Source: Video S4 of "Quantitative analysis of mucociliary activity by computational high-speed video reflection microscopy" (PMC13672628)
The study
The authors grow human nasal epithelial cells, from healthy volunteers and people with primary ciliary dyskinesia, at an air-liquid interface. They film the air-exposed mucus surface in reflected light with a high-speed camera and quantify its motion with their Cilialyzer software.

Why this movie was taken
It is an example of the video processing. It appears to be the stabilized and temporally filtered version of another recording (Video S3); the filter is a pixel-wise band-pass meant to remove static background and high-frequency noise. The donor and disease status are not stated in the available text. Single greyscale panel, no fluorescent marker; individual cilia are not resolved. In the raw reflected image, brightness reports the local slope of the mucus surface (flat spots bright, inclined spots dark); here, after filtering, grey levels show changes over time. Such recordings are normally 3 s at 300 frames per second; this file's playback speed is not stated. Scale bar 100 µm.

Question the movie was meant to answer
After filtering, what movement, if any, is visible at the mucus surface, and how is it organised in space and time?

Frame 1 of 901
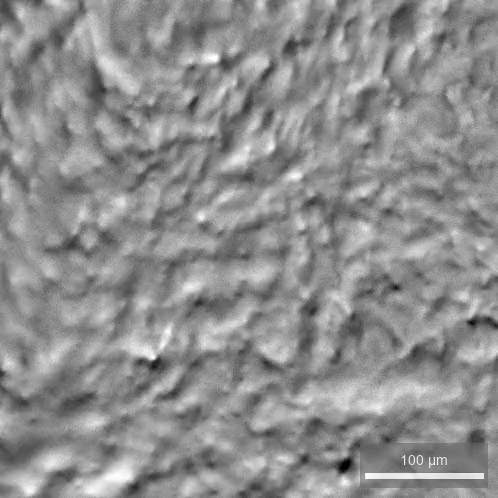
This is a human nasal epithelium rebuilt at an air-liquid interface, where basal cells normally give rise to secretory cells, which supply mucus, and multiciliated cells, each carrying a couple of hundred motile cilia. Dynein motors in those cilia burn ATP to slide microtubule doublets and bend the shaft, typically several to about fifteen times a second. The cilia beat in a thin watery layer, and their tips push the mucus above. Neighbouring cilia are coupled through the fluid, so they tend to beat with a small phase lag, which makes metachronal waves. In primary ciliary dyskinesia, inherited defects leave cilia immotile, stiff or poorly coordinated; this donor's status is not given. The experiment asks whether the beating below can be read from ripples on the mucus surface.

The mucus surface probably is being driven already: static relief should have been filtered out, yet contrast fills nearly the whole field, in short ridges and troughs roughly 10 to 30 µm wide, spanning more than one cell. Their orientation differs between regions, steep along one side and oblique in the middle, suggesting local rather than field-wide alignment. A single frame cannot show beat frequency, travel direction or transport, and some sharp spots may be filter residue from fixed surface features.

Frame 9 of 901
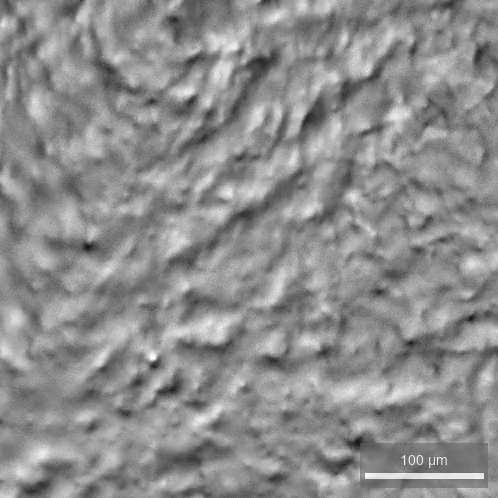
The mucus surface is being reshaped faster than slow drift or drying would do it, which supports active ciliary drive below. The file's 901 frames fit a 3 s recording at 300 frames per second, making this interval about 27 ms, or roughly a quarter of a beat at 10 Hz. In the central region, broken short ripples give way to longer oblique troughs: one deepens first, then a roughly parallel one links up from patches to over 100 µm. At that length it spans many cells, so neighbouring ciliated cells are probably pushing the mucus with related phase, although elastic mucus can also spread a local push sideways. Toward the edges the relief stays patchier and differently oriented, so coordination still looks regional.

Single troughs mostly grow and connect with little clear shift, but the relief as a whole slides about 4 µm toward the upper flank in 20 ms, in every quarter of the field, so the waves probably travel that way. One sharp spot keeps its place, but typical mucus transport would carry it only a few micrometres in this time, so net flow remains untested.

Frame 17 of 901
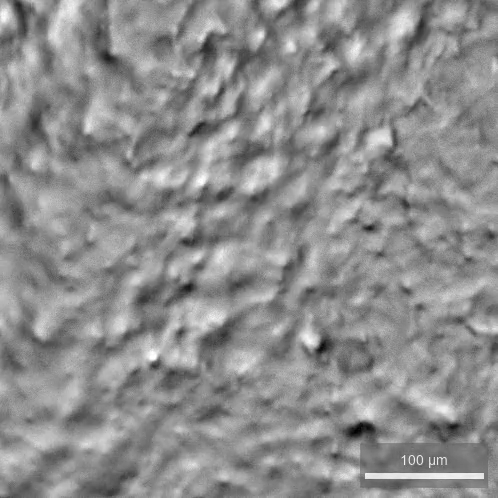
The long-range alignment of the mucus surface breaks down within about 27 ms. One of the long oblique troughs is still recognisable midway, but by the end the central mucus carries short humps and dimples roughly 10 to 30 µm across, while part of one flank has become smoother. Ciliated cells were therefore in register over 100 µm only briefly, if at all. Probably, small cell groups beating at slightly different phases or frequencies add up to a long furrow and then cancel, with elastic mucus blending their pushes. Elastic recoil or crossing ripples could do the same. This interval is only about a quarter of a beat, but set against the first frame, some 53 ms back, the relief is now partly inverted (correlation about -0.4). That is what mucus cycling near 10 Hz should do by half a beat, whether it rocks in place or carries travelling waves.

The sharp spot seen earlier holds its place, and a second bright-dark spot appears beside a rounded patch about 30 µm wide and persists. Both could be anchored mucus or debris. Neither shows clear transport, while the relief around them keeps sliding toward the upper flank, about 5 µm in 20 ms.

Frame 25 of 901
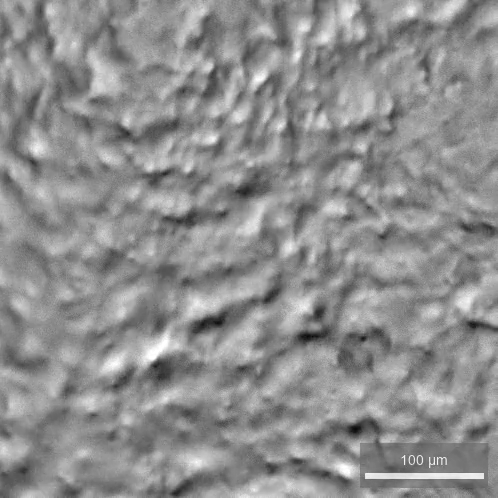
The ciliated cells under the lower central mucus appear to come back into register: scattered dimples rejoin into oblique troughs roughly 35 to 40 µm apart, the steepest spanning many cell widths within about 27 ms. This favours recurring phase alignment over one chance furrow. That trough can be followed as it sharpens and creeps about 10 µm across its own length, with its bright flank shifting the same way. If this is wave travel, it is several hundred micrometres per second, and that speed over that spacing gives roughly 10 Hz, a plausible ciliary rate. One short stretch cannot confirm it, and uneven deepening could mimic movement. Nothing is visibly carried along with the troughs, so wave motion should not be read as mucus transport.

Farther from these troughs, the mucus keeps short, steeper humps, so alignment remains regional. The two sharp spots now part ways. The one beside the rounded patch vanishes early, so it was probably a transient slope. The other keeps its sharp edge in place while the mucus beside it flares into a bright ridge, so it is probably a lasting object such as a mucus clump or embedded particle. The rounded patch stays put while its rim becomes lobed, perhaps a mucus clump or shed cell being flexed.

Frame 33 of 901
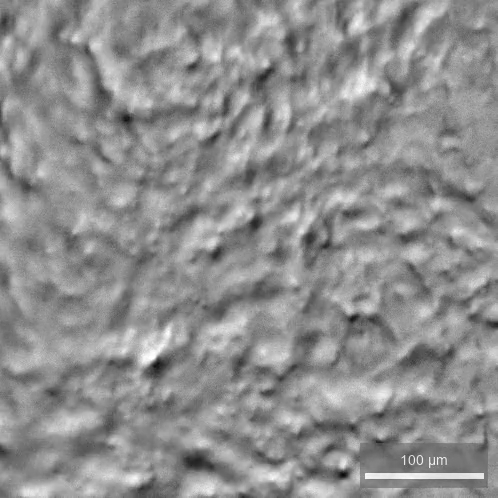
The ciliated cells under the central mucus lose their shared phase again, so the alignment seen a moment ago was another short-lived episode. The steep trough first splits into two dimples, then fades to a faint furrow by the end. One half shifts about 13 µm across its length while the other hardly moves, so it was not one steady wavefront; unequal phase or relaxation in neighbouring cell groups would distort a furrow this way. The beat itself is more regular than its wavefronts: about 107 ms after the first frame, the whole surface has come roughly halfway back to its starting shape (correlation about 0.5), after being partly inverted in between. That supports a rate near 9 Hz.

Elsewhere the mucus is still driven. A new sharp furrow forms near one corner within about 10 ms, then extends and bends, while short ripples sharpen beside the centre. The steep slope just below the fading trough, already present in the first frame, persists nearly in place, perhaps a stiffer clump that yields less. The rounded patch also stays put as its dark lobes give way to an arched rim, consistent with flexing in place. Net transport remains unseen.

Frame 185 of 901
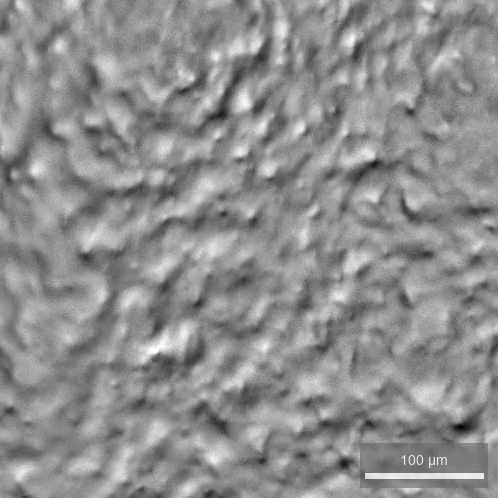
The ciliated cells keep driving the mucus about half a second later, and one local slope now gives a cleaner beat estimate. A bright, steep ridge below centre lengthens along the oblique axis, shrinks to a small spot, then broadens again at nearly the same place after about 107 ms. One such return suggests about 9 Hz, close to my earlier estimate without relying on wave speed. The wider surface also comes closest to itself after about 113 ms, but only partly (correlation near 0.45), so groups of cells probably share a similar rate while their phases keep shifting; elastic mucus could also blur the repeat.

Toward the upper flank, curved bands roughly 50 to 100 µm long persist through the cycle, bending the same way as in the first frames, so alignment there looks lasting rather than new. Some can be followed for about 30 ms while shifting 5 to 15 µm, too unevenly for one steady wavefront. Beside them the smoother patch still ripples only about 60% as strongly as the centre, perhaps with fewer ciliated cells or thicker mucus.

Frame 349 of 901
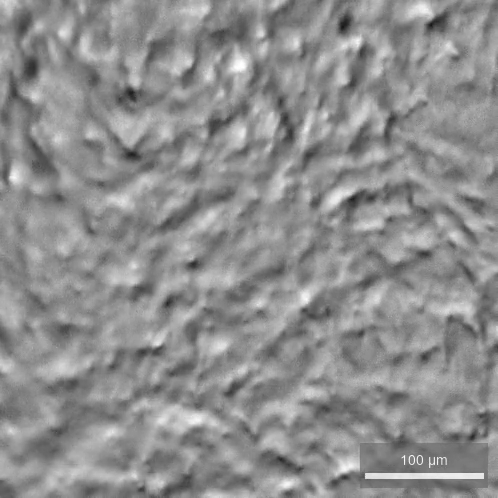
The ciliated cells still drive the whole mucus surface about half a second on, and the central ripples now give better evidence of travelling waves. A steep slope below the centre and a bright ridge roughly 100 µm away both shift about 15 to 20 µm toward the upper flank in some 40 ms, and another bright crest follows more slowly. Separate cell groups therefore probably pass phase along in a similar direction, at roughly 250 to 500 µm/s. With the earlier 35 to 40 µm spacing this fits a rate near 9 or 10 Hz. Because these slopes sharpen and fade as they move, they look like wave phase rather than carried mucus.

Within about 100 ms the central troughs turn from shallow to steeper oblique, and the surface regains its starting shape only in part (correlation about 0.4 after one beat), perhaps because wave trains cross. The smoother patch on the upper flank persists, with little more than half the ripple of the centre, so weaker drive or thicker mucus there looks like a stable local property.

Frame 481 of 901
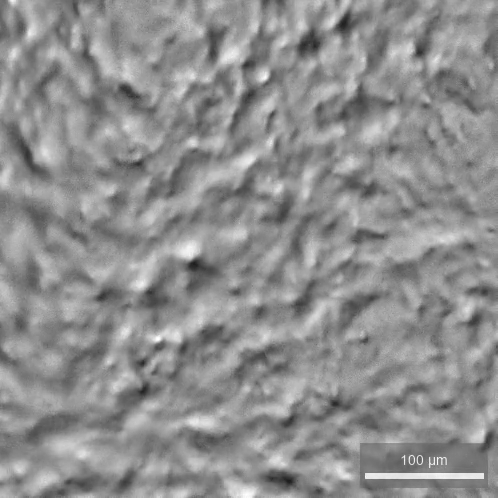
The ciliated cells still send waves through the central mucus in the same direction about 0.4 s later. One long oblique trough below the centre is followed by a second that reaches nearly the same line some 80 to 90 ms later. That is early: most of the surface comes closest to itself after about 107 to 113 ms, or 9 Hz, so single fronts stray from the shared rhythm. The bright slope behind the second trough advances about 15 to 20 µm toward the upper flank in 40 ms, sharpening as it goes. The train's direction therefore seems to persist, while its shape repeats only in part.

Just below, one sharp slope stays put for about 50 ms while the relief around it changes. It is the spot present since the first frame, and it has crept about 17 µm toward the upper flank in 1.6 s, so it is probably a mucus clump being carried slowly rather than one tethered to the epithelium. Near the upper edge, bands still curve around a smoother patch, perhaps because waves bend around weakly driven cells or because beat direction turns there. Fine ripples cross part of the smoother flank, so drive there is probably weak or damped, not absent.

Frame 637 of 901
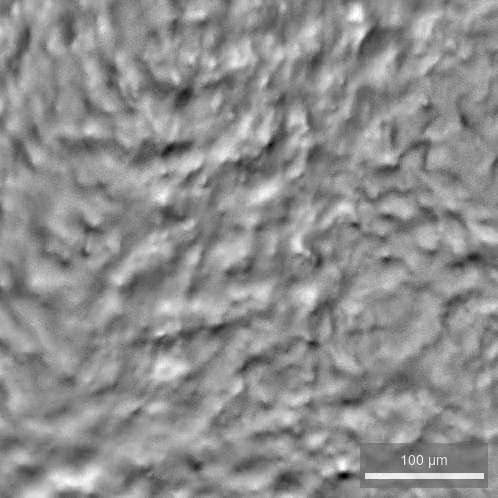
The ciliated cells keep the same beat rate and wave direction half a second later, while the waves remain short-lived. A trough left of centre advances about 17 µm toward the upper flank in 40 ms, fades, and another deepens near its starting place about 90 ms after the first. The surface as a whole takes slightly longer, 107 to 113 ms, to come closest to itself, so the shared rate stays near 9 Hz and this front came early. A longer trough below it travels the same way, bending as it goes, so coupled groups probably share a rate and direction but drift in phase.

Bands still turn from steep along one flank to oblique centrally, so regional alignment outlasts individual waves; differing beat axes or mucus stiffness could cause it. Near the upper edge, bands first curve around the smooth patch, then ripples cross it, so its calm is intermittent. Beside the centre, scalloped ridges now surround a smoother area, perhaps where wave trains meet over weaker drive. Carried mucus is becoming evident: the sharp slope below the centre has moved about 23 µm toward the upper flank since the start, far slower than the waves.

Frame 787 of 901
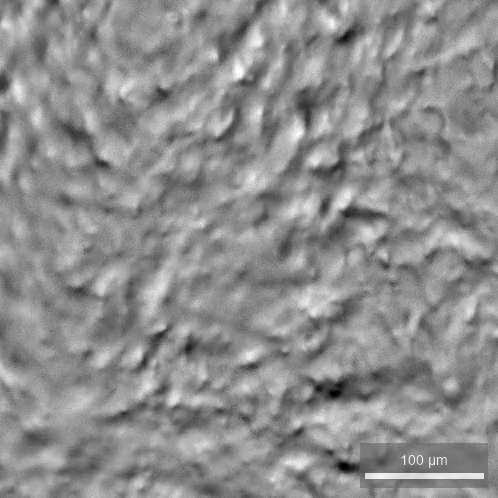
The ciliated cells keep the same working state half a second later: a shared beat rate, regional alignment and waves that repeat only in part. Below the centre, toward the flank away from the smooth patch, a trough about 80 µm long fades within 30 ms and re-forms at nearly the same place 95 to 105 ms after it was first seen, again giving about 9 to 11 Hz. Right of centre, a bright slope moves roughly 20 µm toward the upper flank in 40 ms, so the travel direction also seems to hold.

Left of that trough, one steep slope behaves differently: it deepens, holds for about 40 ms and weakens over one cycle while shifting only a few micrometres. It is the same slope followed since the first frame, now some 27 µm from where it began, so it rocks with each beat while creeping toward the upper flank at about 10 µm/s. A clump or particle carried in the mucus would do this; a tether or a standing point between opposing waves would not drift. Bands still curve around the smooth patch near the upper edge, favouring a lasting tissue or mucus property over chance phase.

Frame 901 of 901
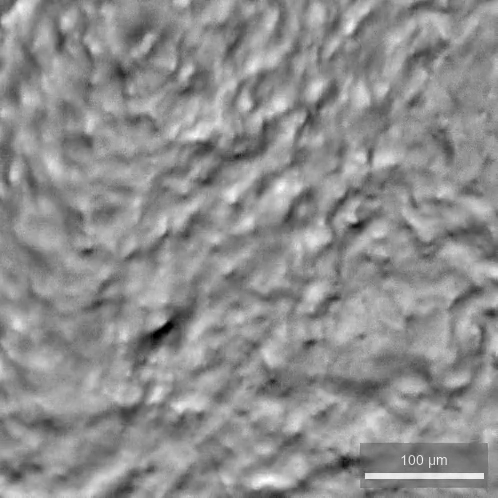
The ciliated cells end the recording in the same working state: regular local drive, with wavefronts that form and break within a beat. Below and left of centre, one steep slope fades over about 40 ms, briefly turns bright, then steepens again within about 13 ms and holds. From one bright phase to the next takes about 115 ms, or 9 Hz. This is the slope followed since the first frame, now about 31 µm from its start, so it is a carried clump or particle rather than a tether; its lopsided cycle might reflect a fast effective stroke and slower recovery, or just mucus recoil.

Through the centre, oblique ridges briefly span about 100 µm, then fragment into humps, while one trough advances roughly 17 µm toward the upper flank in 50 ms. Bands still curve around the patch near the upper edge.

Beating near 9 Hz thus persists for 3 s with regional coordination. It argues against widespread ciliary immotility but cannot exclude milder dyskinesia. The filter weakens slow signals, so the drift that survives it shows that mucus moves but is a poor measure of clearance.

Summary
Multiciliated cells power the mucus surface: dynein bends their cilia, the tips push the overlying mucus, and fluid and elastic coupling link neighbouring cells. Assuming 300 frames per second, this drive runs throughout 0–3.0 s at a steady 9 Hz; local peaks mostly lie between 7.5 and 10.6 Hz, and the kymograph's oblique stripes, about 110–120 ms apart, agree. Ripples travel toward the upper flank at roughly 200–400 µm/s. Central wavefronts align for about 100 µm, as at 0.08 s, then fragment within a beat and re-form. The surface regains its shape with a correlation of about 0.45 after one beat and 0.14 after two, while regional band orientation hardly changes in 3 s.

A second, slower motion lies under the waves. The steep slope below and left of centre forms one continuous track of about 31 µm toward the upper flank in 3 s, or 10–11 µm/s, probably a carried mucus clump or embedded particle. With the beat averaged out, fine surface detail elsewhere creeps the same way at about 10–12 µm/s, while the coarse background in the unfiltered recording and a flickering spot by the scale bar stay put. The mucus is therefore probably drifting over a stationary epithelium, and stage drift is unlikely.

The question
After filtering, the mucus surface shows rhythmic ripples over nearly the whole field, in trains about 35–40 µm apart. Their mean travel has a component toward the upper flank in every part of the field, turning by several tens of degrees between regions, but single fronts keep breaking up. Frame 25 shows long aligned troughs, frames 185 and 901 show more fragmented relief, and the kymograph shows the rhythm, direction and slow drift over all 901 frames. Half a beat apart the relief largely inverts in place.

The movie answers the question clearly for rhythm, wave travel and regional organisation. It does not measure clearance, cilia themselves or disease status; widespread immotility is unlikely, but milder dyskinesia remains possible.

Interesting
1. The drift advances about 1.2 µm per beat, some twenty to forty times slower than the waves, so cilia may carry mucus in small net steps. In excised mammalian trachea, waves ran only about 4–8 times faster than transport (PMC8827335), so this mucus looks slow, perhaps because it is thick or the culture offers no outlet. I am confident of the clump's drift and fairly confident that it is field-wide, though that signal is faint. Tracking beads in unfiltered recordings, and slowing the beat by cooling, would test it.

2. Waves and drift share a direction, suggesting a symplectic component, as reported for the tracheas of six species (PMC8827335). Mucus waves may not copy ciliary phase, so confidence is moderate. Imaging cilia from the side or below while tracking beads would give the effective-stroke direction.

3. Bands curve around a smoother patch near the upper edge from the first frames to the last, perhaps where few ciliated cells, thick mucus or turning beat axes reshape the waves. Nasal cultures can carry mucus in circles (PMC12193728), so turning beat axes are plausible. The curvature is clear; its cause is a guess. Staining the same field for acetylated tubulin, basal-foot orientation and mucins, then re-filming after washing, could separate these.

